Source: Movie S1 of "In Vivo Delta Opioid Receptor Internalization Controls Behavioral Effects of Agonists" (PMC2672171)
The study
The authors use knock-in mice in which the delta opioid receptor is replaced by a functional fluorescent version, DOR-eGFP, expressed at physiological levels. They compare how different delta agonists affect the receptor in neurons and pain responses in the animals.

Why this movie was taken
It is part of the live-imaging comparison of three agonists (Met-enkephalin, SNC80 and ARM390) in cultured neurons. It shows a primary hippocampal neuron from newborn DOR-eGFP mice, grown about 10 to 14 days in culture, treated with 100 nM Met-enkephalin, an endogenous-type opioid peptide. Green is DOR-eGFP, so it shows where the receptor is. Single panel, confocal microscope, 63x objective with 4x zoom, 37°C. Agonist was added at time 0 and stayed in the bath throughout. Recording lasted 60 min with increasing intervals between images, so playback is not linear in time. No clock or scale bar is visible in the two frames checked.

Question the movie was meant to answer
Does the distribution of the receptor in the neuron change during exposure to Met-enkephalin, and if so, how, where and when?

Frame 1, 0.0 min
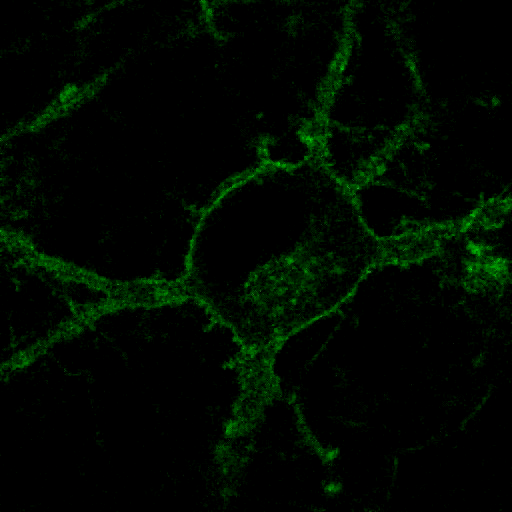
This hippocampal neuron carries its delta opioid receptors mostly at the surface, in the resting arrangement expected before agonist has had time to act. DOR-eGFP outlines the cell body as a thin, nearly continuous rim that runs on into several thick processes, probably dendrites, and into fine side protrusions. The large dark area inside the soma is most likely the nucleus, which excludes a membrane receptor. Beside it lies a dimmer, grainy pool, probably receptor in the ER and Golgi on its way to the surface, though some constitutively internalized receptor could contribute.

DOR is a Gi/o-coupled receptor. In neurons generally, enkephalin binding lowers cAMP, opens inwardly rectifying potassium channels and inhibits calcium channels, damping excitability and transmitter release. In other work, strongly internalizing agonists also drive receptor phosphorylation and β-arrestin recruitment, then clathrin-dependent uptake into endosomes, and internalized DOR is largely sorted to lysosomes.

The experiment asks whether Met-enkephalin sets off this trafficking when the receptor is at physiological levels. Internalization should thin the rim and produce bright, discrete puncta beneath it. The present grains near the nucleus are faint and poorly separated, so they are the baseline against which new vesicles must be judged.

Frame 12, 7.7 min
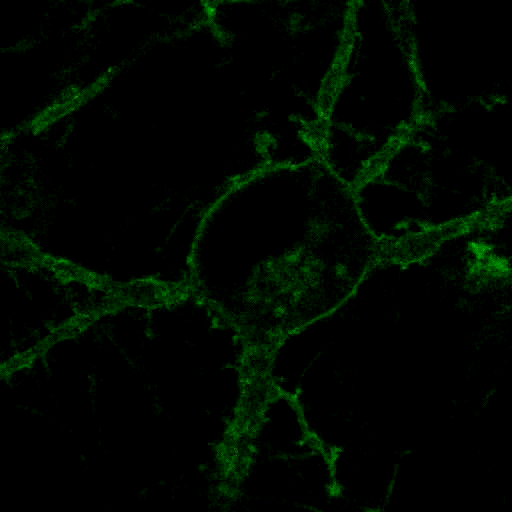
The delta opioid receptor is still at the surface after almost 8 min in Met-enkephalin, and no uptake can be recognised yet. DOR-eGFP still lines the soma as a fine, nearly unbroken rim, as even as at the start, and follows the edges of the dendrites, with no clear row of puncta beneath the membrane. A few blurred spots stand out from the perinuclear pool, but similar spots were already there in the first images. One of them, between the pool and the membrane, is faint at first and clear from about 2 to 3 min. The outer processes and the thin side branch also sharpen over those minutes, so these are most likely existing compartments brought into view by a small change of focal plane, although an early endosome cannot be excluded.

At 100 nM, agonist binding and G-protein signalling have probably begun, though neither is visible here. In other cells, phosphorylation, arrestin binding and clathrin-pit formation take minutes, and single endocytic vesicles would be too faint to see before they fuse into endosomes.

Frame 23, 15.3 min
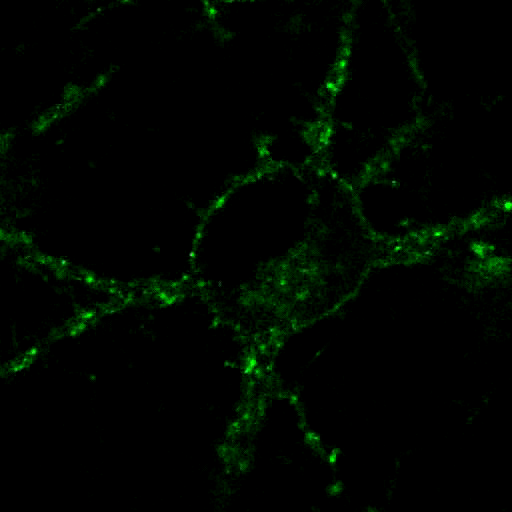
Met-enkephalin is now driving the delta opioid receptors out of their even surface distribution and into clusters, the first convincing sign of internalization. The smooth DOR-eGFP lining of the dendrites becomes slightly grainy, then breaks rather abruptly, at about 14 min, into bright puncta that are fewer and brighter by 15.3 min. The somatic rim thins and beads, though a stretch beside the perinuclear pool stays nearly continuous, so removal is incomplete. Because the change is label-timed and image intervals lengthen, its true onset and speed are uncertain.

Receptors are probably gathering in clathrin-coated pits and entering early endosomes, which would fuse into brighter spots. Beads on the rim could still be surface clusters. Focus drift may dim some dendrites but would not produce puncta across so many. The perinuclear pool stays diffuse, so most puncta probably form locally from surface receptor. The candidate endosome noted earlier near the somatic membrane has faded, making it doubtful as early uptake.

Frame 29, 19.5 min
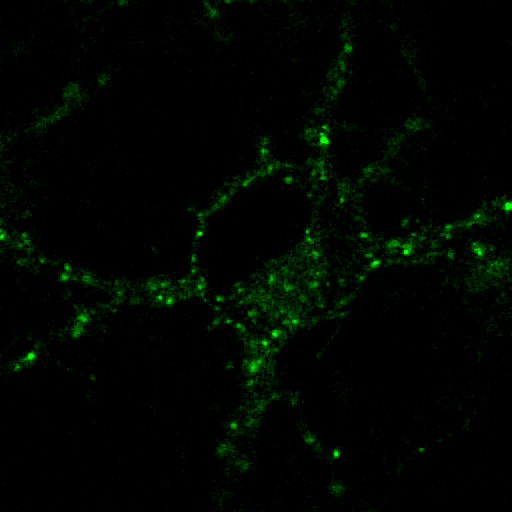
Receptor uptake is now well advanced in the cell body, and receptor is in vesicle-like compartments rather than only clustered at the membrane. The stretch of rim beside the perinuclear pool, nearly continuous at 15.3 min, thins to a faint, interrupted line, about two minutes behind the dendrites and the rim over the nucleus. Round DOR-eGFP puncta multiply in the cytoplasm, clearly from about 16.7 min. One spot just inside the rim near the nucleus is distinct from about 18 min and persists, as expected of an endosome. Over the nuclear side, a beaded rim remains, so some receptor is probably still at the surface.

In the dendrites, the lining fades between fewer, rounder, brighter spots, probably because early endosomes fuse and collect receptor from nearby membrane. Puncta also stand out within the perinuclear pool, and the pool as a whole brightens by about a fifth since 15.3 min while the dendrites do not. This could be the first receptor reaching the soma center in endosomes, but no spot can be followed inward, and the dimming of several outer processes shows that the focal plane is drifting. Drift or bleaching may also exaggerate surface loss, but neither would create new puncta.

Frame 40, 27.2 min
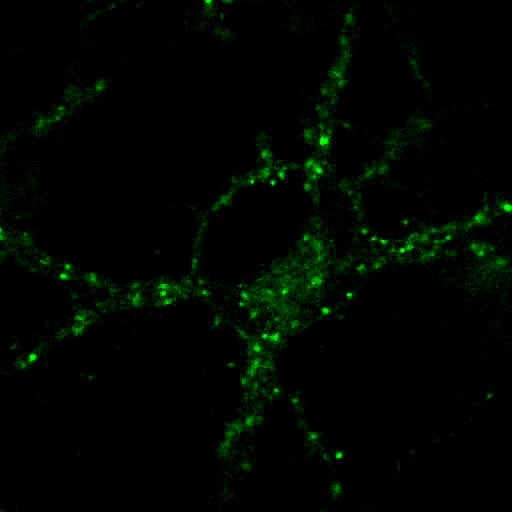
Receptor uptake continues in the cell body, but the membrane has moved from rapid redistribution to slower consolidation, while receptor builds up near the nucleus. Beside the perinuclear pool, a thin DOR-eGFP lining is still visible until about 22 min. It then fades, and from about 24 min two bright round spots stand along that edge and persist to 27.2 min. They are probably early endosomes that have collected receptor from nearby membrane, although surface clusters remain possible. Over the nucleus, the rim is dimmer but still traceable, so some receptor probably remains at the surface. Several puncta now gather where this rim meets a dendrite.

The dendrites keep a similar punctate pattern, suggesting that their main redistribution was over by about 20 min. The perinuclear pool brightens further, by about a third over this interval, while the dendrites stay about level. Endosomes delivering receptor to the soma would explain this, and so would newly made receptor, but single arrivals are not seen. The outer processes remain dim, so a focal plane that now favors the soma may add to the gain. Lysosomal sorting could already have begun, but eGFP alone cannot distinguish early endosomes from late ones.

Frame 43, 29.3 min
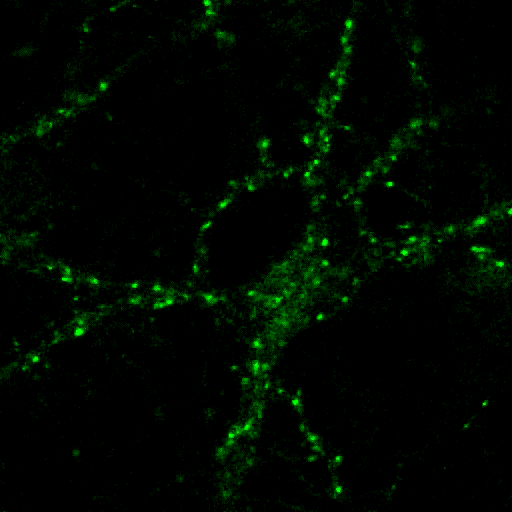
The neuron's receptor distribution hardly changes over these two minutes. The rim over the nucleus looks like a blurred line with beads until 27.9 min, then resolves abruptly at 28.6 to 29.3 min into separate DOR-eGFP spots with dim gaps. It had already broken into beads at about 14 to 20 min, and the outer processes regain brightness at the same moment, so a restored focal plane explains this better than a new round of uptake. The spots, so close to the membrane, could be endosomes just beneath it or coated-pit clusters.

The two spots on the edge beside the perinuclear pool persist with similar spacing, so these compartments show no net inward transport over about 5 min. The perinuclear pool keeps its brightness, now with more spots resolved in it. With the focal plane close to its early position again, the pool is nearly twice as bright as it was at 7 to 8 min, so its earlier gain was not only a focus effect. The gathering of puncta where the rim meets a dendrite has thinned, so it was not a lasting accumulation. The return of the outer processes makes bleaching or permanent receptor loss an unlikely full explanation for their fading.

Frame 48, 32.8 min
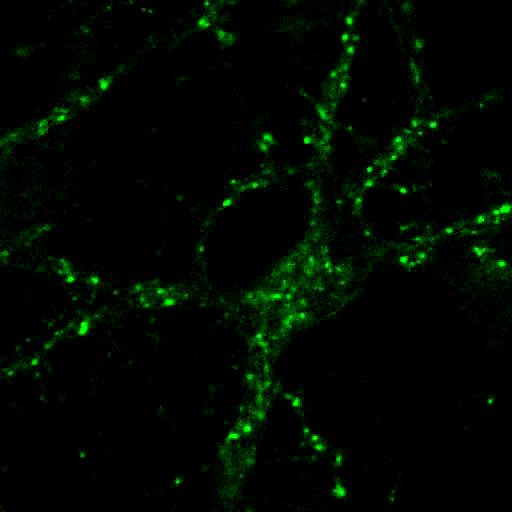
Receptor-bearing compartments in the cell body are rearranging, while the dendrites hold the punctate pattern they had already reached. The two DOR-eGFP spots on the edge beside the perinuclear pool stay in place until about 31.4 min, then one dims as the other sits slightly further along the edge, and by 32.8 min neither is distinct. They may have moved inward, fused or left the focal plane. A faint thin line remains there, so some receptor is probably still at the surface. Over the nucleus, the rim carries fewer distinct foci, with one bright spot persisting.

Over the same last minute or so, the perinuclear pool becomes coarser, with more separate spots and short bright streaks. This fits endosomes carrying receptor toward the cell center, where late endosomes and lysosomes often gather in other cells, but no spot can be followed inward. A slight focus change could also reveal existing ER, Golgi or endosomal structures, so delivery remains tentative until this texture persists.

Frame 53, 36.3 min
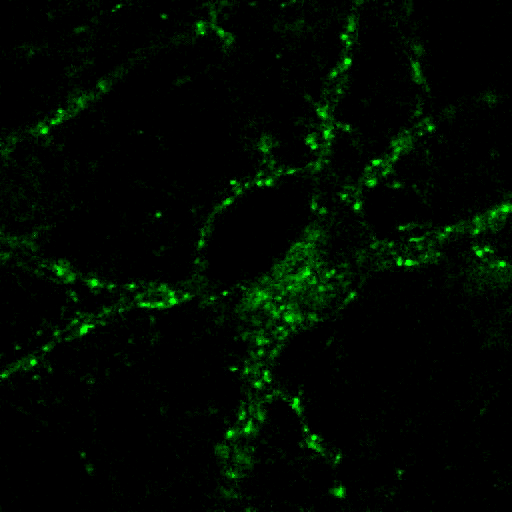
The neuron's cell-body membrane keeps a low, patchy receptor content, with local clusters forming on it but no measurable further loss overall. Beside the perinuclear pool, the thin DOR-eGFP line persists to about 34 min. A spot then stands out on it from 34.9 min and remains at 36.3 min. The edge between two neighboring dendrites looks dim by 35.6 min, with a bright spot at one end, and a thin dotted line is visible there again at 36.3 min. Receptor may be collecting into coated-pit clusters or endosomes just beneath the membrane, though focus could account for the coming and going of the lines. The beaded rim over the nucleus remains, now traceable to the dendrite, so uptake there is still incomplete.

Within the perinuclear pool, the bright streaks do not last, but separate spots persist in a diffuse background. That modestly supports endosomes among biosynthetic receptor. The pool is about twice as bright as early in the recording, although its spots do not clearly multiply in these minutes and none can be followed inward. The dendrites hold their punctate pattern, with no sign of a smooth lining returning while agonist remains.

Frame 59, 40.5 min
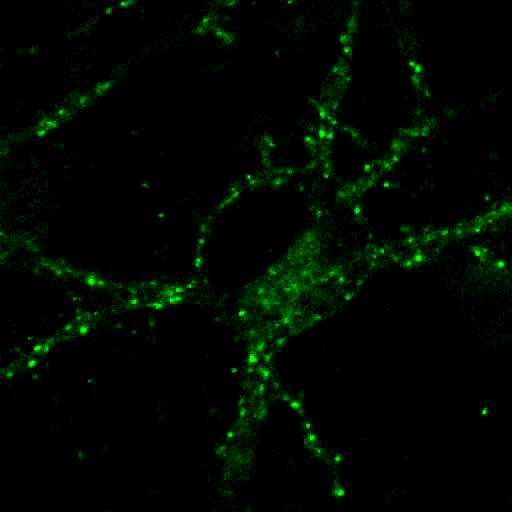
The neuron is holding a near-steady punctate distribution, with no net receptor loss from the last stretches of somatic membrane. The edge between two neighboring dendrites shows a thin DOR-eGFP lining at 37.0 min and most clearly at 38.4 to 39.1 min, so the line there comes and goes, probably with focus. The bright spot at its end stays put throughout, as expected of a tethered endosome or a stable surface cluster. Beside the perinuclear pool, the faint line also comes and goes, but by 40.5 min several separate spots stand along it. The rim over the nucleus remains beaded.

The perinuclear pool keeps its raised brightness and its separate spots, which are about as many at 38.4 to 39.1 min as at 36.3 min; the smoother look at 40.5 min belongs to a less sharp image and does not show loss. Receptor that gathered in the pool is therefore still there, with no sign of net clearance by degradation, although eGFP would miss a balance between arrival and breakdown. Dendrites remain punctate, so many compartments still appear to lie near where they formed.

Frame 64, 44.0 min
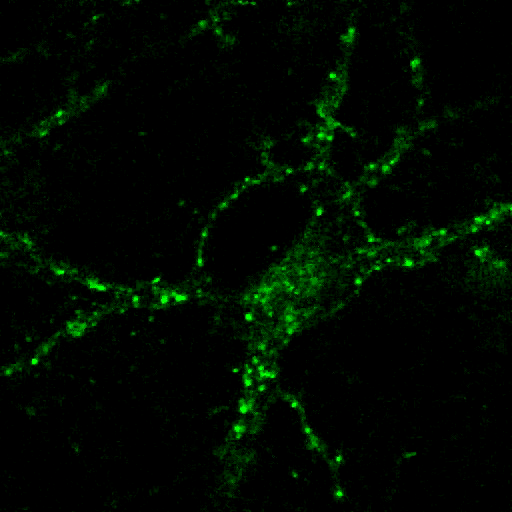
The neuron keeps its punctate receptor distribution, with slow local consolidation at best. The edge between two neighboring dendrites carries a thin DOR-eGFP lining at 41.9 min, then separates into a short row of spots by 43.3 to 44.0 min. Beside the perinuclear pool, the line is clear at 41.9 min and fainter afterward, while one round spot near the adjacent dendrite stands out from 42.6 min and stays put. Receptor is probably collecting there in coated-pit clusters or endosomes just beneath the membrane. Over the nucleus, however, the rim looks almost smooth at 41.9 to 42.6 min and beaded again by 44.0 min, so focus affects how clustered it appears, and some receptor probably remains at the surface.

Separate spots remain visible within the perinuclear pool, and neither their number nor the pool's brightness changes clearly over these minutes. The thick dendrite below the pool ends with fewer, larger puncta, consistent with endosome fusion, while beads in its thin branch barely move.

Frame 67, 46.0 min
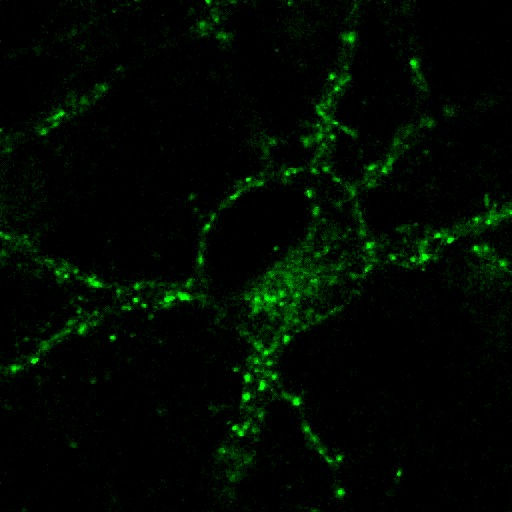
The neuron holds its near-steady punctate distribution, with individual receptor compartments turning over locally. Where the soma meets the dendrite beside the perinuclear pool, the round DOR-eGFP spot dims and breaks into smaller spots from 44.7 min, so it was less stable than I suggested. Around the same corner, another spot brightens through 45.3 min and persists. Early endosomes fusing, dividing or moving a short way could explain this, but direct transfer between the spots cannot be seen.

Some receptor probably remains at the surface: the edge between the two neighboring dendrites regains a thin lining by 46.0 min, so its separation into spots was not lasting, and a faint line persists beside the pool. Focus could account for both; recycling is possible but not shown.

Within the pool, several bright spots group on its nuclear side at 45.3 to 46.0 min, perhaps late endosomes or lysosomes, but this is too brief to show progressive delivery. The bead at the tip of the thin side branch stays put.

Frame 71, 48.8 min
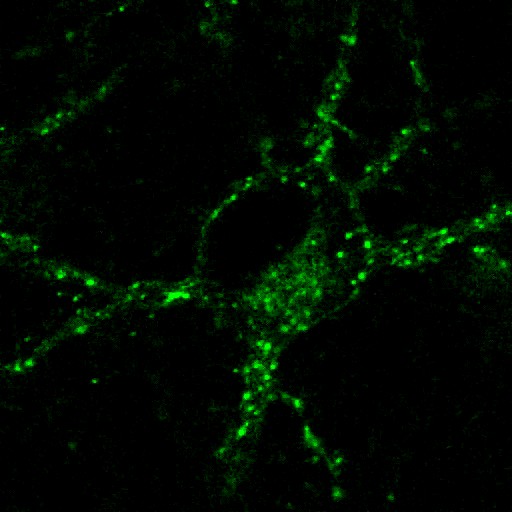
The neuron now shows more distinct receptor compartments in the cytoplasm between the perinuclear pool and the nearest dendrite base. One or two round DOR-eGFP puncta stand out there at 46.7 min, several do by 48.1 min, and two bright ones remain well inside the membrane at 48.8 min. Their roundness and position fit endosomes better than surface clusters. They may come from the dendrite or the adjacent membrane, but none can be followed, and a focus change could also reveal existing vesicles.

Along the adjoining edge, the lining between the neighboring dendrites fades while a bright spot at its end persists. The line beside the pool is clear at 46.7 min, then thinner and more beaded. Both have recovered before, so lasting surface loss is unproven. Over the nucleus, some rim remains.

The bright grouping on the pool's nuclear side disperses, while spots gather near the thick dendrite, so receptor within the pool shifts about without a clear change in its total. At the corner where the dendrite beside the pool meets the soma, a bright spot is still present through 48.8 min, probably a compartment held just beneath the membrane.

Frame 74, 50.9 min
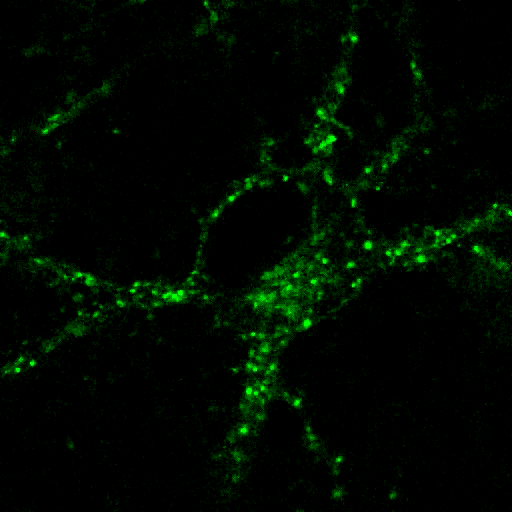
The neuron's overall receptor distribution stays steady while individual compartments keep moving and regrouping. The two bright puncta between the perinuclear pool and the dendrite base leave their positions by 49.5 min. One spot then appears closer to the pool and lies at its margin through 50.9 min. It could be one of them carried a short way inward, the best hint of inward transport so far, but the image spacing leaves its identity uncertain. Foci also regroup on the pool's nuclear side by 50.2 to 50.9 min, so that grouping recurs without clearly growing.

Beside the pool, the thin DOR-eGFP line is clear again at 50.2 min, then fades as a spot on it, present since 49.5 min, brightens. This fits local collection into a cluster or endosome, though focus contributes. Some receptor probably remains at the surface, including over the nucleus. The bright spot between the neighboring dendrites stays put, so mobile and apparently tethered compartments coexist.

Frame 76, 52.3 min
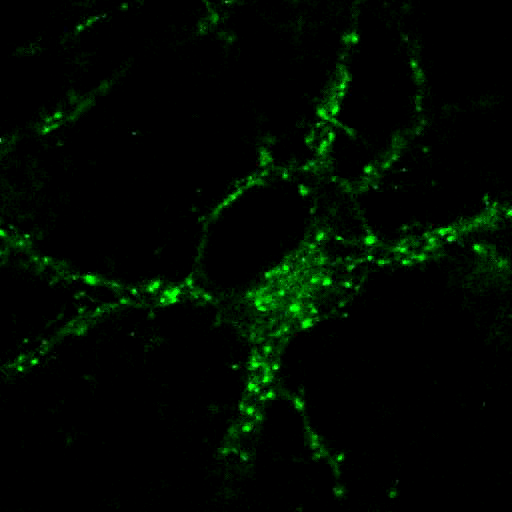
The neuron keeps receptor in a punctate, mostly internal distribution, while compartments regroup fastest at the base of the dendrite beside the perinuclear pool. The compact group of DOR-eGFP puncta there spreads into a row by 51.6 min, then into two uneven rows running toward the soma by 52.3 min. This could be endosomes moving along the dendrite's microtubules, but spots cannot be matched across frames, and a slightly different focal plane may separate them better. The bright spots between the neighboring dendrites and on the pool's outer edge stay put, so some compartments still appear tethered.

The thin line beside the pool breaks into small spots by 52.3 min, while part of the rim over the nucleus becomes smoother. These opposite changes argue against a coordinated final wave of uptake and leave some receptor probably at the surface. The perinuclear pool brightens again, by roughly 15% since 50.9 min, while the outer processes stay level, so receptor is probably still gathering near the nucleus. One spot there brightens by 52.3 min, perhaps by endosome fusion, but the spot I suggested had moved inward can no longer be followed securely.

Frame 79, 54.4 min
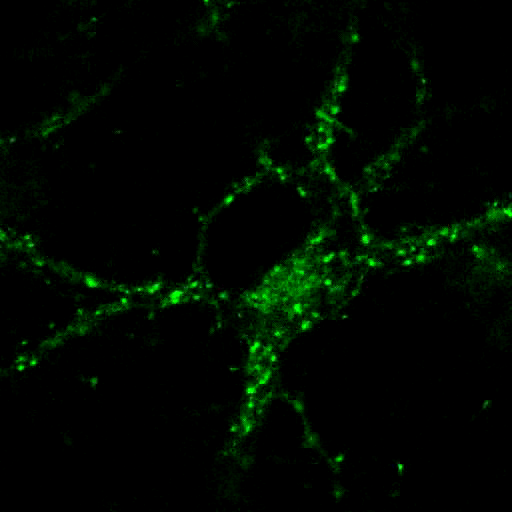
The neuron is still condensing receptor along the somatic membrane in small patches, without a net shift in overall distribution. Over the nucleus, the stretch of rim that had become smooth at 52.3 min brightens at one point by 53.0 min. That spot then stands out and stays put through 54.4 min, while the neighboring DOR-eGFP lining dims and becomes beaded. Receptor is probably collecting there in a coated-pit cluster or an endosome just beneath the membrane, although focus may exaggerate the loss of lining.

The edge between the neighboring dendrites changes the opposite way, regaining a bright, uneven line by 54.4 min above its persistent spot. Focus could reveal surface receptor that was always there; recycling remains possible but unshown.

Within the perinuclear pool, the spot that brightened at 52.3 min is indistinct at 53.7 min, and one appears near the same position at 54.4 min, so my suggestion of fusion is weak. The pool nevertheless holds the brightness it had gained, well over twice that of the first minutes, and many separate spots stand in it at 53.0 min. Receptor there is therefore being retained, in endosomes or lysosomes or as new biosynthetic receptor. The dendrites stay punctate.

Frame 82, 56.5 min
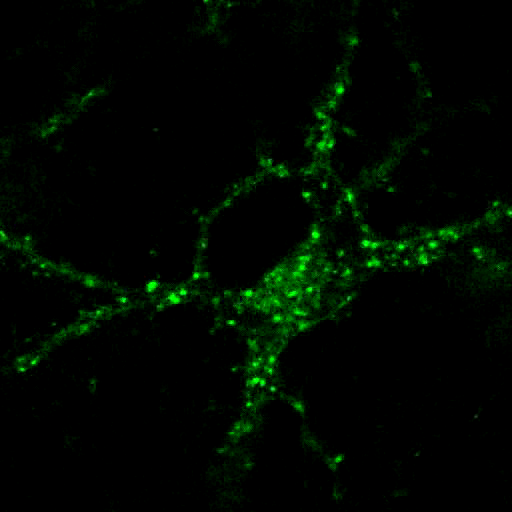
The neuron still holds most of its receptor in puncta, and the clearest change is inside the perinuclear pool. The pool's smooth DOR-eGFP texture gives way to many separate spots by 55.1 min. These favor its nuclear side at 55.8 min and are fewer but still distinct at 56.5 min. At the end of the pool along the nucleus, an elongated spot stays in place and becomes round and bright, perhaps as endosomes or lysosomes cluster or fuse. The abrupt onset could also reflect a focal shift through existing compartments, and no spot can be followed in from the periphery.

Over the nucleus, the bright spot on the rim fades after 55.1 min and the lining looks more even, so the receptor collection I proposed there did not last. Beside the pool, a persistent spot flattens as a thin line reappears at 56.5 min. Some receptor therefore probably remains at the surface, or returns there, though recycling is not shown. The spot between the neighboring dendrites stays put.

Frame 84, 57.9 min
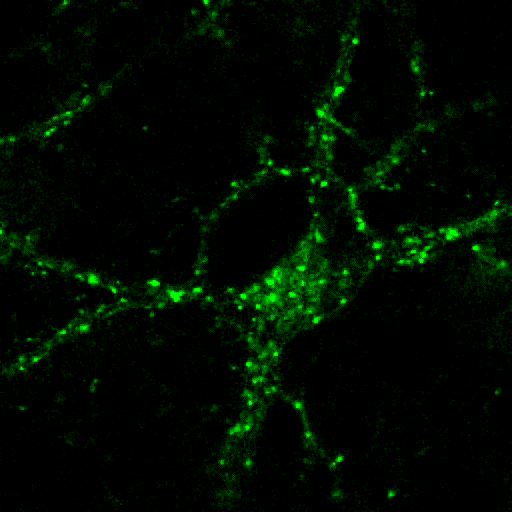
Near the end of the recording, the neuron still holds its receptor mainly in puncta, with local regrouping but no return to the smooth surface pattern while Met-enkephalin remains. At the base of the dendrite beside the perinuclear pool, two uneven rows of DOR-eGFP spots give way by 57.9 min to a compact group slightly farther out, leaving fewer spots at the base. Endosomes may have moved along microtubules, but none can be matched between frames. The outer processes sharpen at the same time, so a focal shift probably contributes.

Beside the pool, the thin line fades by 57.2 min and separate round spots mark that edge by 57.9 min. The edge between the neighboring dendrites dims, then carries bright spots. The rim over the nucleus is again beaded, so some receptor probably remains at or just beneath the surface.

Within the pool, several spots persist on the nuclear side, but the bright spot at its end dims and loses its roundness, weakening my suggestion of clustering or fusion there.

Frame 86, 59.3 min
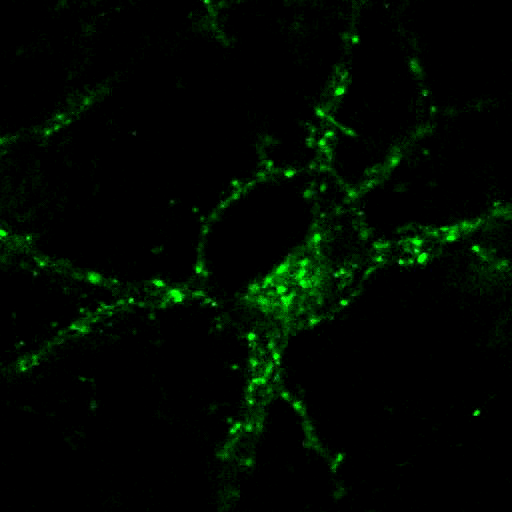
The neuron ends the hour with its delta opioid receptors still mainly in puncta, and the smooth surface lining has not returned while Met-enkephalin remains. Along the edge between the neighboring dendrites, the DOR-eGFP spots weaken by 58.6 min and the edge is faint by 59.3 min. The long-lived spot at its end dims too, so my reading of a tethered compartment no longer holds securely, though a focal shift could contribute. Over the nucleus, a thin beaded rim is still traceable, and one spot on the pool's outer edge stays put, so uptake is probably incomplete.

Several bright foci remain on the nuclear side of the perinuclear pool, which is now about three times as bright as before uptake began. This fits receptor gathering in late endosomes or lysosomes, although new synthesis could contribute. In the thick dendrite below, some puncta give way to short, elongated profiles by 59.3 min, perhaps endosomal tubules or neighboring vesicles blurred together. Overall, the surface redistribution was early, at roughly 14 to 20 min, and was followed by slow local turnover at the periphery and a gradual gain near the nucleus; recycling and degradation remain unresolved.

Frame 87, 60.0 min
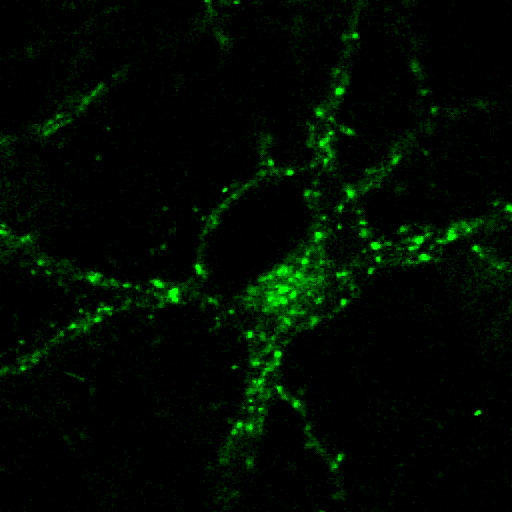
The neuron finishes the recording with delta opioid receptors still concentrated in puncta, and the last interval brings local regrouping rather than recovery of the surface pattern. Along the edge between the neighboring dendrites, distinct DOR-eGFP spots stand out again by 60.0 min, including the one at its end. Its dimming at 59.3 min was therefore probably focal, and a tethered compartment there remains possible.

In the thick dendrite below the pool, the short elongated profiles give way to mostly separate spots, so my suggestion of endosomal tubules is weak; neighboring vesicles blurred together explain them better. Within the pool, the brightest foci now lie more centrally than along its nuclear side. The pool is at its brightest of the hour, so receptor has accumulated near the nucleus even though the foci keep shifting.

Over the nucleus, the rim is thin and smoother in places, so some receptor probably remains at the surface. With agonist still present, ongoing uptake may be roughly balanced by recycling or new delivery, but this single label cannot separate those routes or show degradation.

